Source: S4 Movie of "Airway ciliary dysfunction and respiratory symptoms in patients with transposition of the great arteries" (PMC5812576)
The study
The authors recruited patients with isolated transposition of the great arteries (TGA), a congenital heart defect, without other visceral laterality defects. They assessed airway cilia by videomicroscopy of nasal scrapes, measured nasal nitric oxide, recorded respiratory symptoms and sequenced exomes. Ciliary motion was scored by a panel blinded to clinical status.

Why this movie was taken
It is one of a set of example recordings of ciliary motion from a healthy control and from individual TGA patients; this one is from patient 7096. Nasal tissue was obtained by curettage of the inferior nasal turbinate and filmed by videomicroscopy. The image is a single greyscale transmitted-light panel with no fluorescent marker or colour code; it shows nasal epithelium with cilia. The file has 410 frames of 260 by 188 pixels. A white scale bar is at lower right, but its length is not stated in the text available. Frame rate and real duration are not given, and no clock is printed. Whether the sample is the original scrape or was recultured is not stated for this movie.

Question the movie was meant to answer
How do the cilia on this patient's nasal epithelium move, in stroke shape, amplitude and coordination between neighbours?

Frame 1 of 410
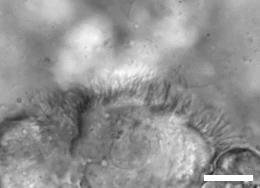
Multiciliated cells of the nasal lining are seen edge-on here, in a scraped fragment whose apical surface curves outward and carries a dense fringe of cilia into the fluid. Each motile cilium normally has a 9+2 axoneme, in which dynein arms slide the microtubule doublets and the resulting bend gives a stiff, extended effective stroke and a curled recovery stroke. Neighbours beat slightly out of phase, so metachronal waves carry mucus along. The embryonic node also uses motile cilia, to set left-right asymmetry, and shares many components with airway cilia. A beating defect in this TGA patient could therefore point to a ciliary contribution to the heart malformation, though airway motion is only indirect evidence.

The patient's cells have clearly built cilia: they form a near-continuous fringe over the central cells, and on the sloping shoulder individual shafts stand fairly straight and fan outward. Tilt varies between tufts, which could reflect different beat phases, surface curvature or disordered orientation. A round outline within the central cell mass is probably a nucleus, and the thin strand beyond the tips may be mucus or a stray cilium. One still cannot show whether the cilia beat, how far they bend or whether they are coordinated.

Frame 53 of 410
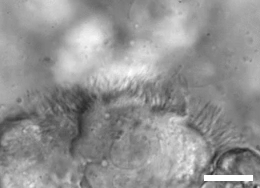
The patient's cilia are motile: they swing and bend while the cells beneath stay in place, so the axonemal dyneins must be generating force here, and passive drift of the fragment cannot explain the change. On the sloping shoulder, shafts that lean down the slope in frame 1 swing upright by about frame 21 and lean down the slope again, now nearly parallel, by 53. The upper shoulder cilia have therefore gone through about one stroke and returned close to their starting tilt. At the edge of the neighbouring central tuft, the shafts shift between slanted, crumpled and upright, so they do bend, possibly during recovery.

Cilia within a patch often lean together, which suggests local coordination, but adjacent tufts hold different postures. That fits either a metachronal phase lag or imperfect coupling between cells. The mean tilt of the upper shoulder shafts changes by only about 15 degrees in this stroke and many look fairly straight, so the sweep may be reduced, although single shafts could swing further. Beat frequency cannot be read without a time base. The thin strand beyond the tips barely moves, making mucus or an inactive cilium more likely than a beating one.

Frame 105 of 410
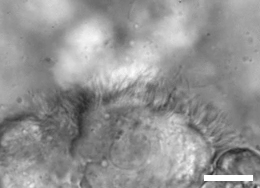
The patient's cilia keep beating, but the patches do not share one rhythm. On the shoulder, shafts stand long and upright around frames 60 to 71, then lean down the slope and look short by 92 to 98. At 100 to 103 some still slant low while immediate neighbours are already upright, and they are only straightening again at 105. The alternation fits an extended effective stroke and a folded recovery stroke, although tilting out of the focal plane could also shorten a shaft. One such cycle takes the shoulder about 50 frames, and neighbours within it are not fully in step.

Other cells repeat sooner: the inner cilia of the central tuft about every 41 frames, its outer edge about every 30, and the fringe beside the cleft about every 22. Cells beating at different rates cannot hold a fixed lag, so the graded posture between tufts is not by itself a metachronal wave. In the zebrafish nose, beat frequency also varies in patches and synchrony is only local (PMC9940908), so unequal rates alone do not prove a defect. The strand beyond the tips stays put, so it is passive.

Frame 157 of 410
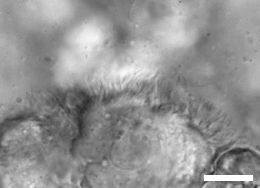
The patient's cilia go on beating with no sign of arrest, so their axonemes keep cycling between extended and bent shapes while the cell bodies stay still. On the shoulder, neighbouring shafts first stand long and parallel around frames 112 to 123, then lean down the slope by 139, and look shorter and splayed by frame 157, about one full cycle. At the edge of the central tuft, cilia alternate between leaning, upright and folded low, and one dark hooked profile at about 140 supports real bending rather than simple pivoting.

The tuft edge lies low once while the shoulder cilia are fully extended, but lies low again in frame 157 when they are splayed. A fixed phase lag would repeat the same pairing. The edge still repeats about every 30 frames and the shoulder about every 51, so the two patches slip past each other because they beat at different rates, and fluid coupling between them is too weak to lock them. Within the shoulder patch, the parallel poses suggest some local entrainment, probably through the shared fluid, but the splayed pose at 157 shows it is incomplete.

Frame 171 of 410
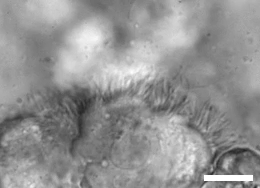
The patient's cilia here unfold from a low, bent state into an extended one, cell patch by cell patch. The shoulder cilia, short and splayed in frame 157, straighten into long parallel shafts by about frames 162 to 164 and then hold that posture with only small changes of tilt. The central tuft's edge is still folded low at that point. Its cilia emerge as slanted shafts around frames 165 to 169 and form a fuller, slanted crest by frame 171, narrowing the gap.

The shoulder leads the tuft edge by several frames in this one sequence. That order need not mean that the shared fluid carries a wave from one to the other: the edge repeats about every 30 frames and the shoulder about every 50, so the lead should change from beat to beat. The straightening of the shoulder within about seven frames, followed by a long extended hold, shows that motion is spread unevenly through its slow cycle. The axonemes probably complete recovery and enter extension here, but the effective-stroke direction and its full amplitude remain unresolved.

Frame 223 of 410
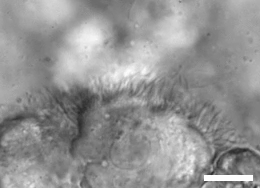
The patient's cilia keep cycling between extended and folded shapes, and neighbouring tufts still take up different phases. The central tuft's edge is extended but slanted, with dark hooked tips, around frames 172 to 176, folds through 178 to 182 and is low and indistinct at 184 to 188. Its outermost cilia look hooked or crumpled around 197 to 206 while those further in are upright, so bends do form along the axonemes, and posture is staggered even within one tuft. They slant toward the shoulder at 208 to 210, drop by 212 to 214 and stay low to 223.

On the shoulder, shafts are short and splayed at 188, lean down the slope at about 199, stand long and upright by 214, and at 223 are still long, with curved tips. The same low tuft edge therefore pairs with different shoulder postures. That is expected because the edge repeats about every 29 frames and the shoulder about every 49, so no fixed lead can persist between them. The two neighbouring cells are effectively uncoupled in time, even though each keeps beating.

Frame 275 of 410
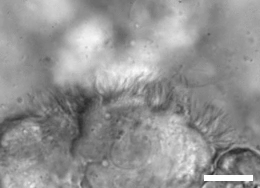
The patient's cilia keep beating through this interval with no patch coming to rest, so their dyneins are still driving repeated bends. Shoulder shafts stand long and straight at frame 232, look shorter at 240 to 249 with some bent tips, extend again at 258 to 266, and are fanned out by 275. The extended posture is therefore regained, which argues against rigid, fixed cilia here, although the shafts stay close to perpendicular to the cell surface and are not seen to lie flat along it.

Between the shoulder and the central tuft, cilia often appear as a low, speckled patch, clearest at 228 to 237, 258 and 275, while the tuft beside them stands upright. Those specks could be folded, hooked shafts or cilia seen nearly end-on.

Shoulder cilia are extended at 232 but short at 240, although the tuft is fairly upright both times. The pairing keeps changing because the patches keep their own rates: about 49 frames per beat on the shoulder, 42 for the tuft's inner cilia, 29 at its edge and 21 on the fringe toward the cleft.

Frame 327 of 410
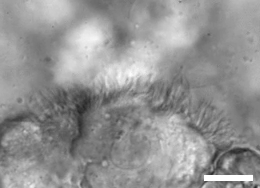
The patient's cilia are still cycling, and the shoulder and the tuft edge still run on separate rhythms. Shoulder shafts stand long and parallel at frames 284 and 318 while the tuft's outer edge is only a low, speckled patch. By 327 that edge has filled with long shafts slanting toward the shoulder, whose own cilia remain extended. The edge rises after the shoulder here, as it did between frames 157 and 171, but a 30-frame and a 50-frame beat must meet in the same order now and then, so this repeat does not show that the shared fluid carries a lag between them. At 275 the shoulder was fanned out beside the same speckled edge.

The specks give way to full-length shafts, so they are probably motile cilia in another part of the stroke, either folded or seen end-on, and not a bald or immotile patch. On the shoulder, shafts lean away from the tuft at 301 and are steep again by 318, showing repeated sweep. At 307 to 313 some shafts slant low while neighbours stand upright, so even this patch is not fully in step. Its full amplitude and effective direction remain unresolved.

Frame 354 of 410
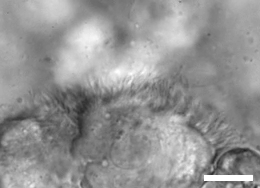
The patient's cilia pass from extension into a folded or tilted state here, and the central tuft's outer edge goes first. Its long shafts gather into a leaning bundle at frame 331, are crumpled and crossing at 336, and stay low and speckled through 341 to 349, while the tuft's inner cilia stand as a parallel row at 345 and 349. The shoulder cilia remain long at 336, curve along their length at 341 to 345, and by 354 look shorter and lean down the slope away from the tuft. Those smooth curves support dynein-driven bending along the axoneme.

The tuft edge extended after the shoulder but now folds before it. That follows from its faster beat, about 29 frames against 50 on the shoulder, so it completes extension and folding while the shoulder is still extended. Within each patch, neighbouring shafts often move together, so local coordination looks stronger than coupling between patches.

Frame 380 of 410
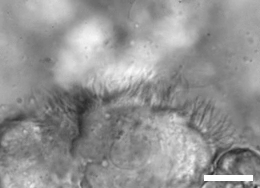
The patient's shoulder cilia recover from their low posture in one continuous swing. Leaning down the slope at frame 354, they steepen through 358 to 367, stand long and nearly parallel by 371, and are still extended and slightly fanned at 380. Neighbouring shafts mostly move together, so this patch is at least partly in step. The mean tilt of the upper shoulder changes by only about 20 degrees, more than a flicker but modest, and the shafts stay near perpendicular to the cell surface; single shafts may swing further, or toward the viewer.

The central tuft's outer edge goes through more of its cycle meanwhile. Its cilia are crumpled and hooked at 358 to 363, and some form a long bundle slanting toward the shoulder at 371. By 376 that bundle is gone, exposing a dark band along the apical surface, either the zone where basal bodies anchor or cilia lying flat; shafts tilted out of focus could also vanish this way.

As at 327 to 349, the edge folds while the shoulder stays extended. The edge beats in about 29 frames and the shoulder in about 50, so this is what unequal rates would produce.

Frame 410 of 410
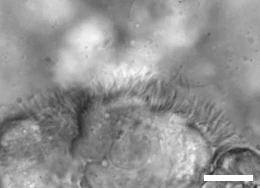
The patient's shoulder cilia bend and extend again as the movie ends. Long and fanned at frame 380, they develop hooked, bunched tips at 390, curve along their shafts at 395 to 400, look short and indistinct at 403 to 405, and show long shafts again by 410. That fits dynein-driven bends followed by re-extension, but mean tilt hardly changes between 405 and 410, so shafts may have returned to focus.

The central tuft's inner cilia stand as parallel rows at 385 to 395 while the shoulder is bending. The gap between them stays speckled to about 400, then partly fills with shafts. The dark band persists beneath standing cilia, so it is more likely the apical anchoring zone than flattened cilia.

Overall, these cilia are motile and bend, but they are poorly synchronised: one beat takes about 50 frames on the shoulder, 42 and 29 in the inner and outer parts of the central tuft, and 21 toward the cleft. In the study's healthy control recording the whole fringe repeats about every 33 to 36 frames and its cilia swing down close to the surface, which the shoulder cilia here never visibly do. The beat therefore looks asynchronous and probably reduced in sweep. Effective-stroke direction and frequency in hertz remain unresolved.

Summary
Multiciliated nasal cells move surface fluid by beating: axonemal dyneins slide microtubule doublets, and the axoneme turns that sliding into bends. In this patient's fragment the cell bodies stay still while the cilia cycle throughout all 410 frames, and no patch comes to rest; without a clock, times are frame numbers only. Sloping-shoulder cilia repeat about every 50 frames: upright near 21 and 70, leaning down the slope near 53 and 98, splayed at 157, extended by 162–164, leaning again at 199 and 354, and upright by 214 and 371. The central tuft beats faster, about every 42 frames in its inner part and 29 at its outer edge, and the fringe toward the cleft about every 21. The edge therefore rises after the shoulder at 165–171 and 327 but folds before it at 336–349. Within a patch neighbours often lean together, yet at 100–103 and 307–313 some shoulder shafts lie low beside upright ones.

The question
The movie answers this in part. Stroke shape: the cilia are motile and bend along their length (341–345, 390–400), so the epithelium is neither immotile nor uniformly rigid. Amplitude: shoulder shafts, averaged over the patch, change tilt by about 20 degrees and stay near perpendicular to the surface, whereas cilia in the healthy control recording swing down close to it; the sweep is probably reduced, unless the beat plane faces the viewer. Coordination: the control fringe repeats about every 33 to 36 frames almost throughout, with crests travelling along it, but here neighbouring patches differ more than twofold in beat period and no fixed lag between them could be detected. The beating is best described as asynchronous between cells and only partly in step within them. Frequency in hertz and effective-stroke direction cannot be read. One fragment cannot establish a ciliary disorder or link cilia to this patient's TGA; scraping damage, local load or temperature could also alter the beat.

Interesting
Adjacent cells keep different rates throughout the movie, although they share the same fluid. Zebrafish nasal cells also form frequency patches, yet metachronal waves persist there (PMC9940908), so unequal rates alone need not abolish transport. Dynein activity, calcium or local mucus load may differ between cells. Confidence in the unequal rates is fairly high, in their cause low; calibrated recordings of many fragments, before and after reciliation, would show whether the trait belongs to the patient.

The thin strand beyond the tips keeps nearly the same place while cilia beat nearby. It could be tethered mucus or an inactive cilium. I am fairly sure it does not beat, but unsure what it is; acetylated-tubulin and mucin staining would identify it, and tracer beads would show whether these cilia drive flow past it.

A rounded, smooth-edged cell at the foot of the shoulder shows no clear cilia of its own. It could be a secretory cell, a cell rounded up by scraping, or one whose ciliated face points away. Confidence is low; focal stacks plus FOXJ1, MUC5AC and viability staining would help.

